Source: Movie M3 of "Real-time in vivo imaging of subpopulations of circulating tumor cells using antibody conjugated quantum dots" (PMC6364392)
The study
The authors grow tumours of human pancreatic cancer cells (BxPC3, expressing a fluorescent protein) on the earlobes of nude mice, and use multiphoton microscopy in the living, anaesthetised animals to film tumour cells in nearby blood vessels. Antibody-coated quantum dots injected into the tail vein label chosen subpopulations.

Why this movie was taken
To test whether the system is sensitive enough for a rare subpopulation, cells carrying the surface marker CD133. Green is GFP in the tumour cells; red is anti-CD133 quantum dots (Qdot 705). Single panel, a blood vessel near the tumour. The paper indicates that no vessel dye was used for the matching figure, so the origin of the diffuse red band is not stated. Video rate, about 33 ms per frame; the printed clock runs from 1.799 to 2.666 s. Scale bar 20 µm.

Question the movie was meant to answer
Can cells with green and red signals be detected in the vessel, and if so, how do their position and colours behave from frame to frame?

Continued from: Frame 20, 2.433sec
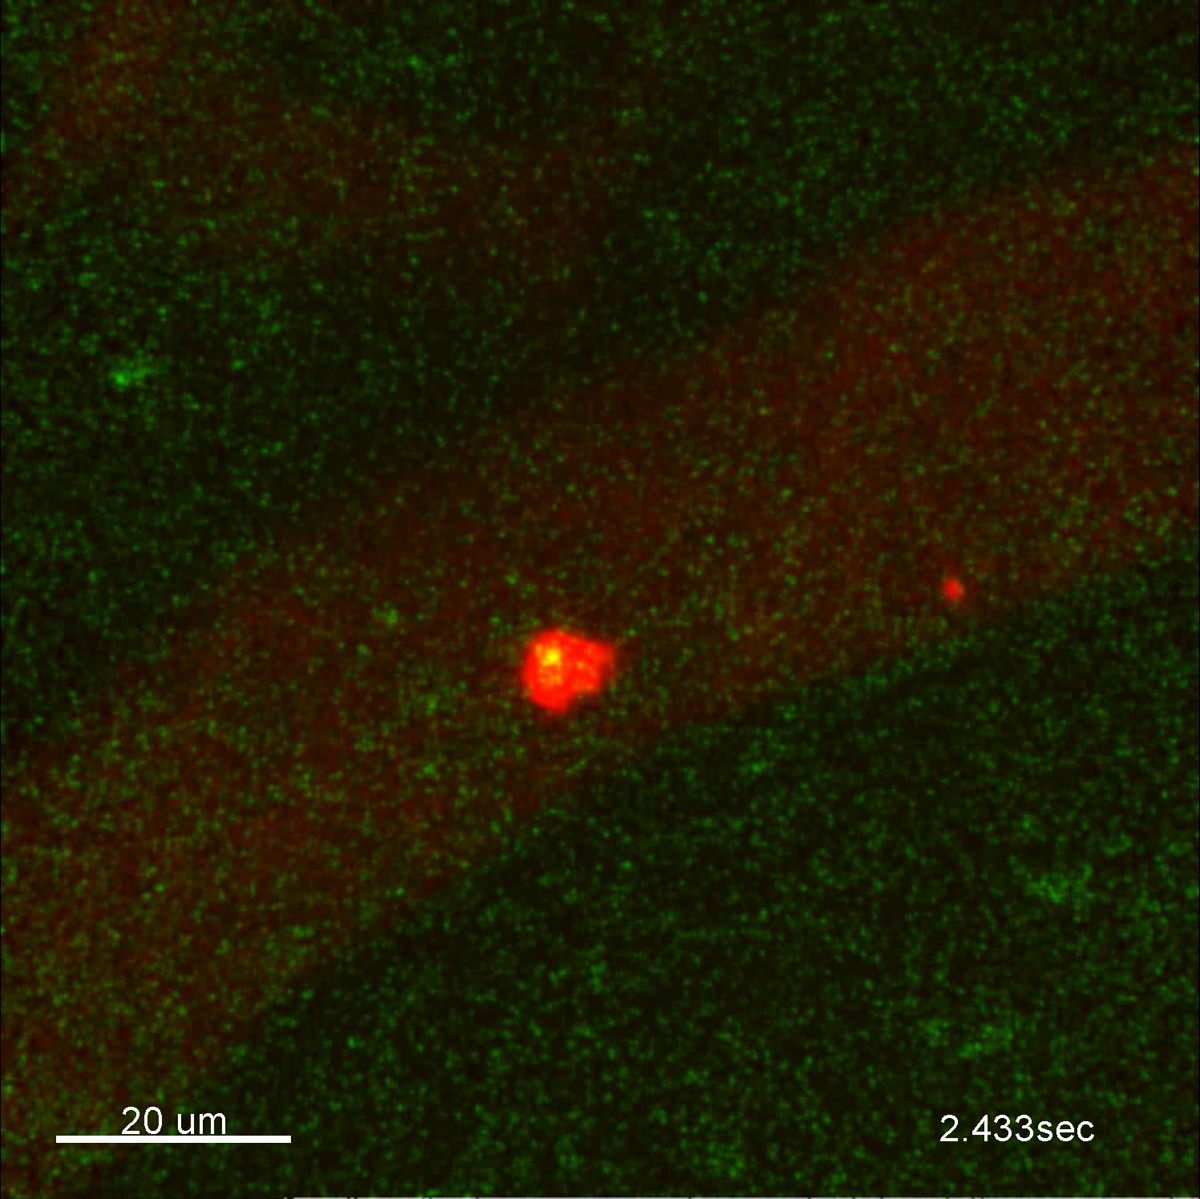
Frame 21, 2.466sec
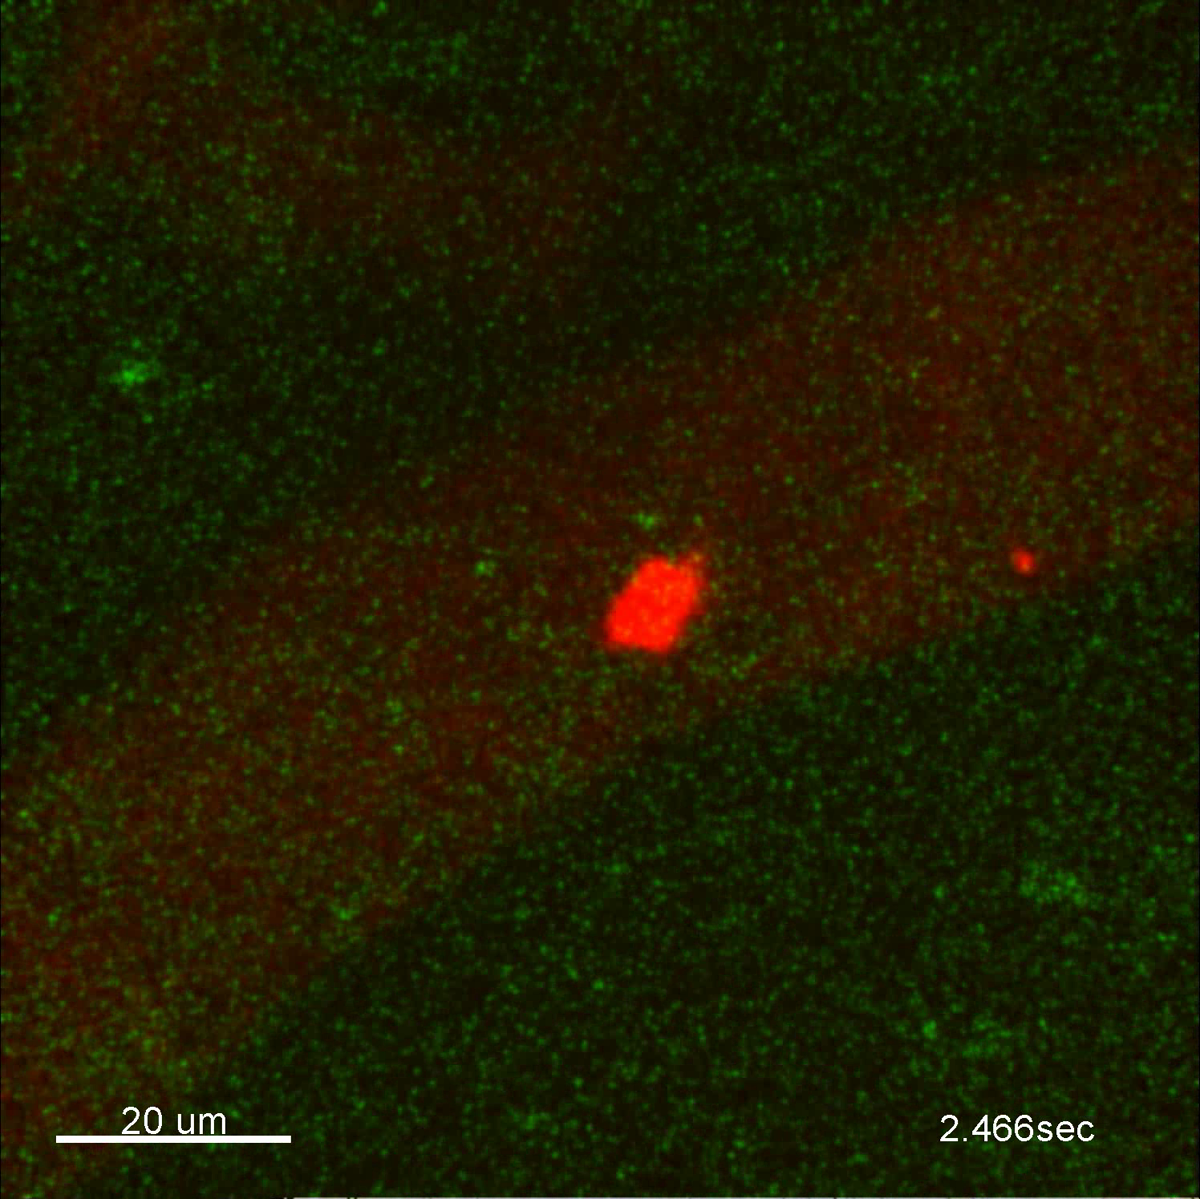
Shear keeps turning or deforming the candidate tumour cell, and its GFP-bearing part has probably left the imaging plane. The bright patch disappears within 33 ms, leaving speckle near noise, while anti-CD133 dot signal stays strong and even across the body. GFP-channel signal falls without dot dimming, further weakening simple spillover. However, an intact cell filled with cytoplasmic GFP should show some from most angles, so this favours a small GFP compartment, such as ingested tumour debris in a phagocyte. A very dim tumour cell remains possible.

Plasma carries the body about 9.5 µm, near 290 µm/s, somewhat slower but without adhesion. It elongates along the flow to about 10 × 6 µm and loses its notch; a faint tip at the leading end, toward the lumen centre, may be an out-of-focus edge or lobe.

A new GFP-channel speck without dots lies about 7 µm away, toward the lumen centre. To come from the lost patch it would have had to travel about 14 µm in one frame, faster than any neighbour now in view, so release is unlikely. The earlier speck continues elsewhere in the lumen at about 270 µm/s.

Near the wall, the third body stays about 2 µm across and again moves at roughly 190 µm/s, supporting a slower layer.

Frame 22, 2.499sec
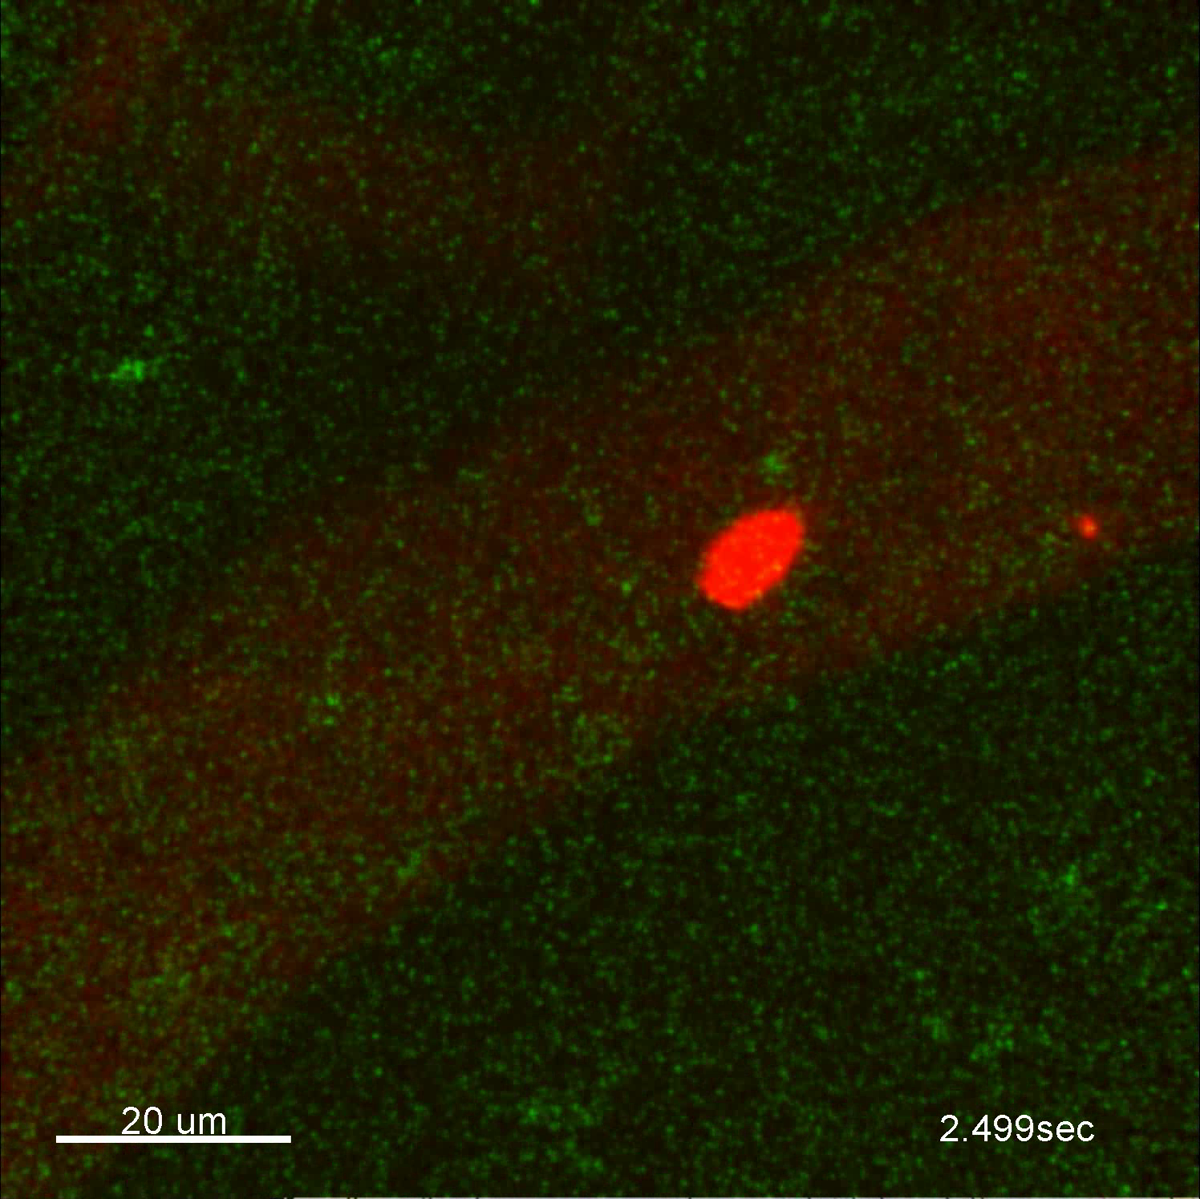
Shear is probably rounding off and stretching the candidate tumour cell, whose anti-CD133 dot signal now fills one smooth ellipse of about 10 × 7 µm. The notch is gone, making two attached cells less likely. The downstream end tilts toward the lumen centre, as expected when faster plasma pulls on the inner side of a deformable cell, though scanning a moving body could add tilt. The faint leading tip has also gone, fitting an out-of-focus edge.

The body still shows only scattered GFP-channel specks for a second interval, favouring a small GFP compartment out of plane over bright, evenly spread cytoplasm. The GFP-channel speck toward the lumen centre advances about 12 µm, near 350 µm/s, and lies about 8 µm from the body. It brightens slightly and outpaces the body, so it is probably a separate particle on a faster streamline; tumour debris or an autofluorescent blood cell could look like this.

Blood carries the body at about 270 µm/s and the third body near the wall at about 190 µm/s, without adhesion.

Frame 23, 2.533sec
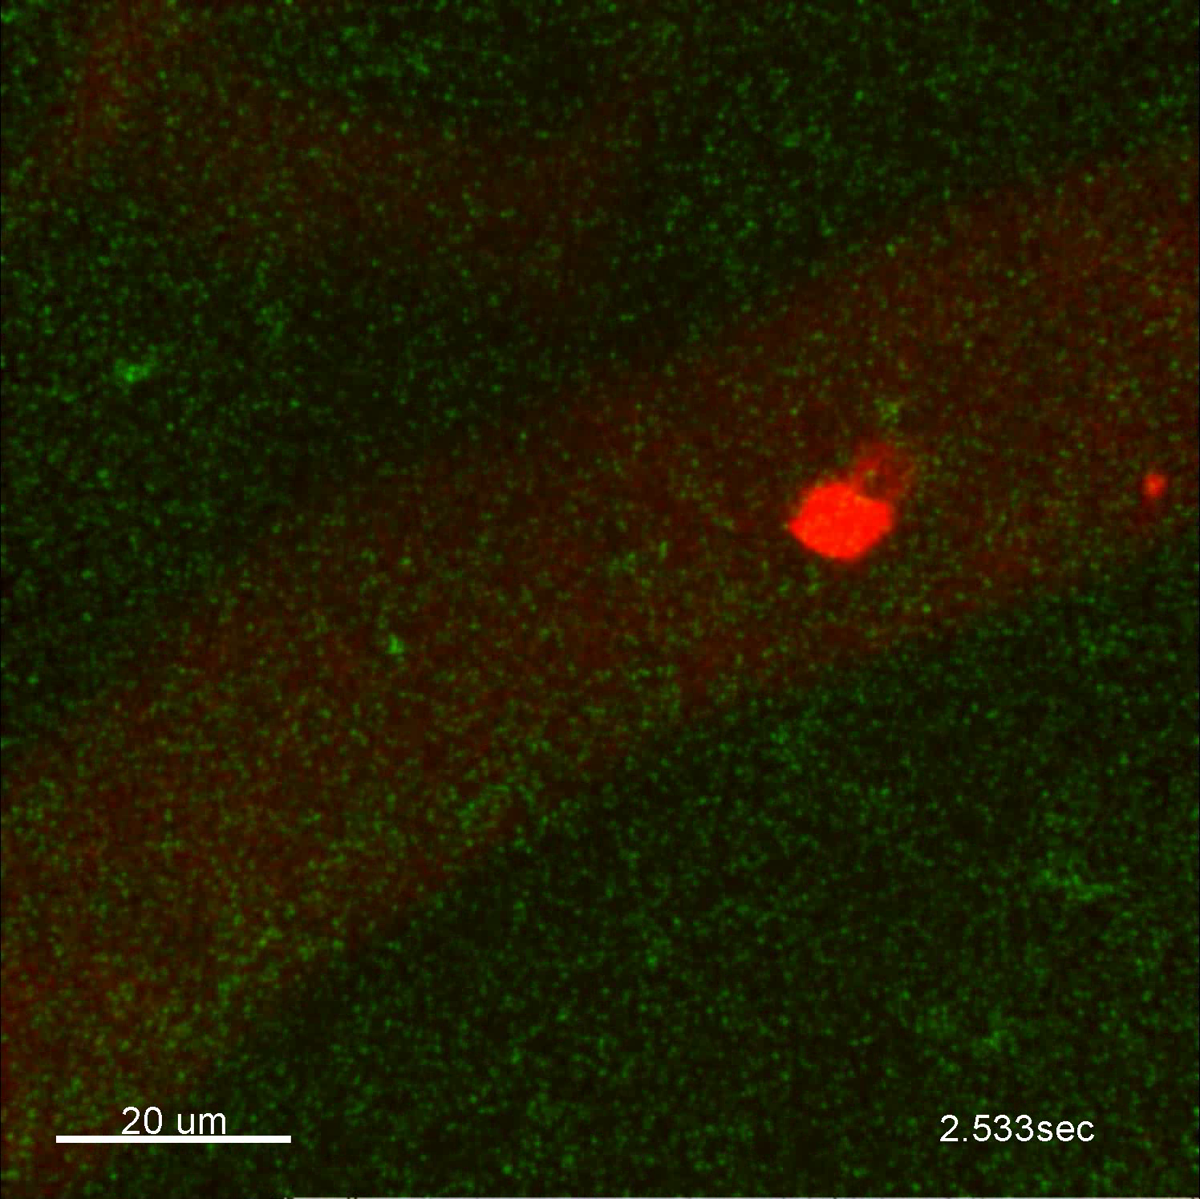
The candidate tumour cell is turning or deforming in shear, bringing a second, dimmer part into the imaging plane. A lobe about 5 µm across now joins its leading, lumen-centre side, with anti-CD133 dots forming a loose rim around a dim centre. That pattern fits surface label around an unlabelled interior, as in a membrane bleb or a small attached cell or fragment. A dim lobe lay on the same side at 2.399 s, so one attached part may be moving in and out of focus. This reopens the two-part body that I called less likely last time.

Plasma carries the bright part about 8–8.5 µm, near 250 µm/s. The GFP-channel speck ahead of it advances about 11 µm along the same direction for a second interval, so it is probably a real particle rather than chance noise. Its distance from the bright part has grown from about 7 to nearly 11 µm since 2.466 s. It is therefore probably carried on a faster streamline rather than attached, and it is fainter now. The body itself still lacks GFP above speckle, so tumour origin remains unproven.

Near the wall, the third body continues at about 200 µm/s.

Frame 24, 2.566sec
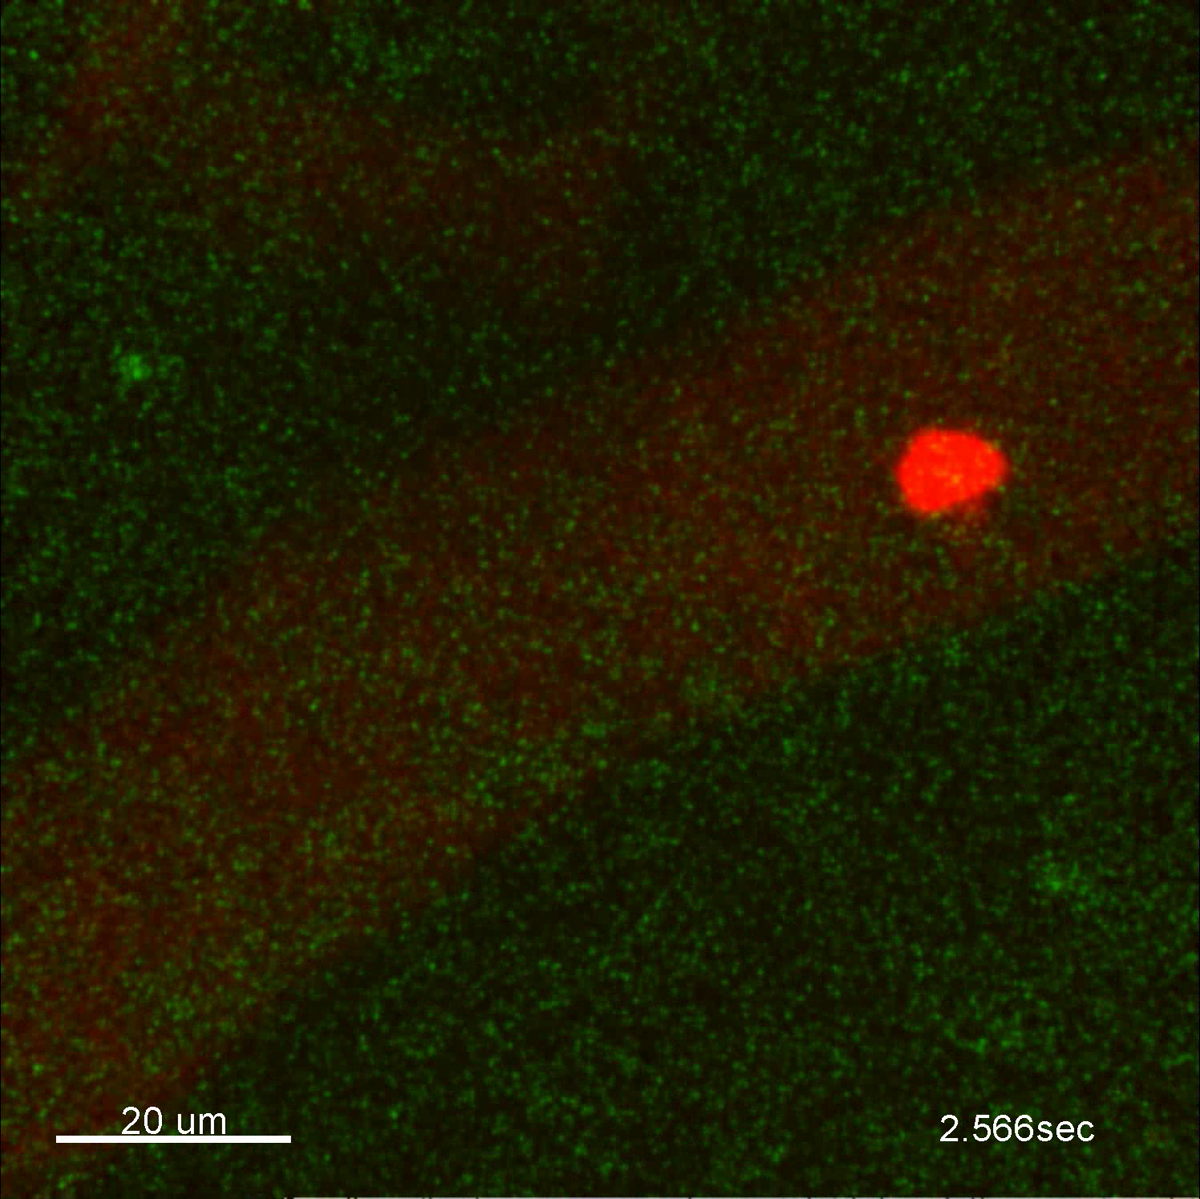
The candidate tumour cell has changed the profile it shows to the imaging plane, and its rimmed lobe has disappeared. A much smaller, faint fringe of anti-CD133 dots now lies on the opposite, wall-facing side. Faster plasma toward the lumen centre would turn the body in that direction, but about half a turn in 33 ms is probably too much for the modest shear this near mid-lumen. More likely the lobe left focus and another edge entered. The compact profile, about 9.5 × 7 µm, does not settle whether this is one cell or two.

Plasma carries the bright part about 10 µm, near 305 µm/s. Averaged with the last interval, that is about 275 µm/s, so the speed-up may only reflect shape change.

The body's GFP-channel specks remain close to noise, leaving tumour origin unproven. The particle that ran ahead is no longer detectable; having faded over the last interval, it has probably left the imaging plane. The third body has left downstream.

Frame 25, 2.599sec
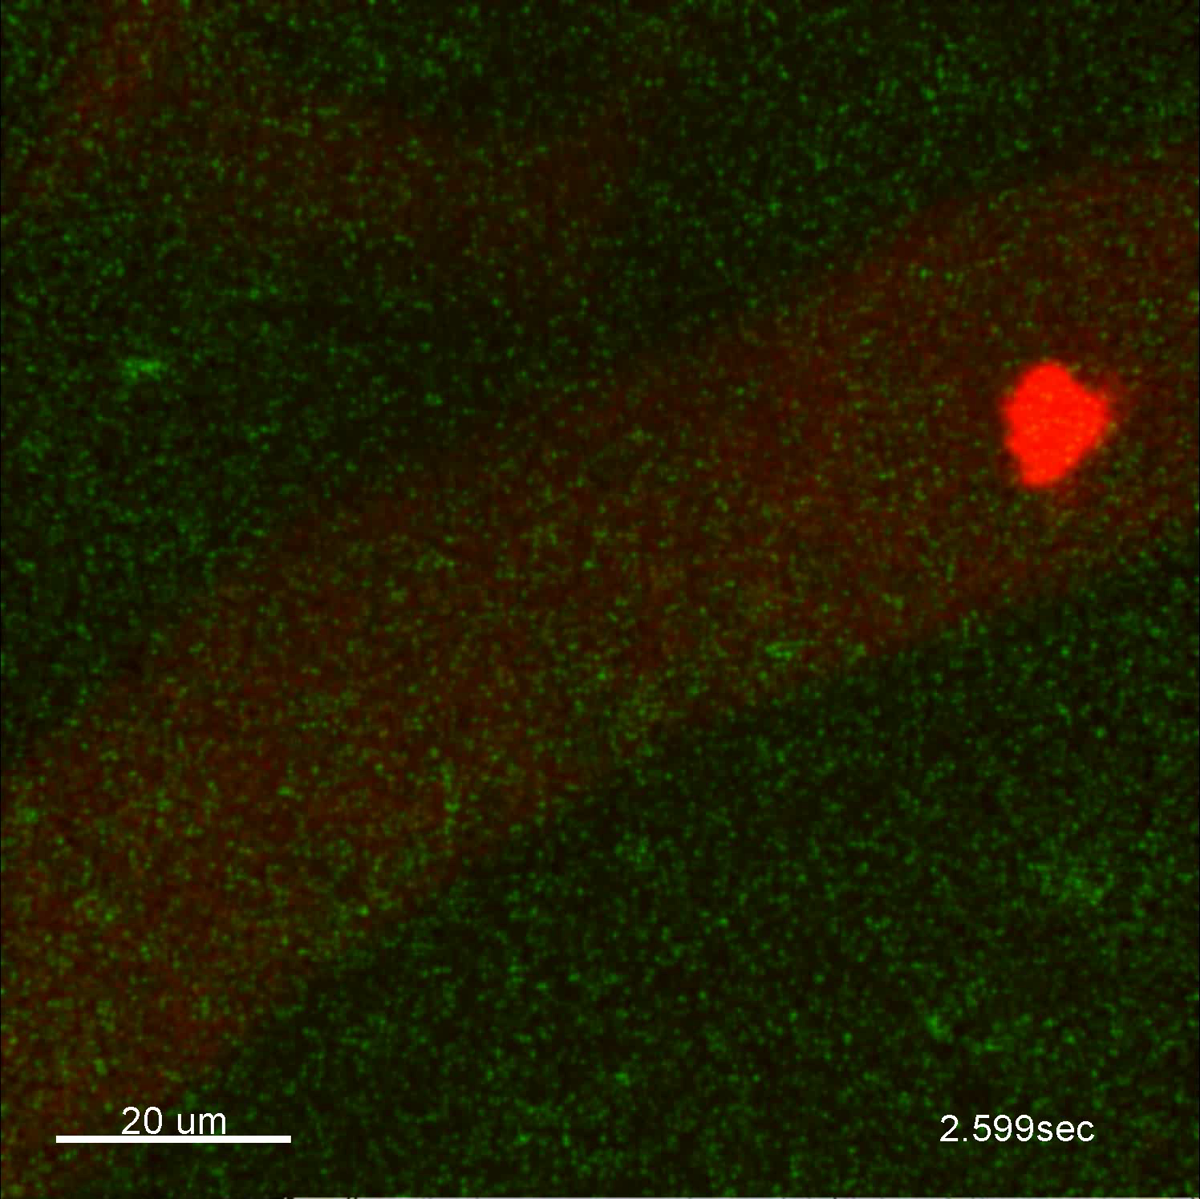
Shear is probably turning the candidate tumour cell crosswise. The edge of its dot-labelled profile changes from an ellipse along the flow to a kite, about 11 µm long across the flow and 9 µm wide, with a blunt upstream face and a downstream point. An oblique profile was seen at 2.399 s, with mostly flow-aligned profiles between. In other work, elongated bodies in shear spend most of their time aligned and flip briefly, which could explain the sequence, but one clear crosswise profile cannot establish a cycle.

The profile is also about a third larger, so turning in the plane is not enough; a broader slice has probably entered focus, and the faint wall-facing fringe may now form part of its lower corner. This size suits a tumour cell or a large phagocyte better than a small leukocyte.

Plasma carries the body about 10 µm, near 300 µm/s, without adhesion. GFP-channel specks stay near noise for a fifth interval, so its tumour origin remains unproven.

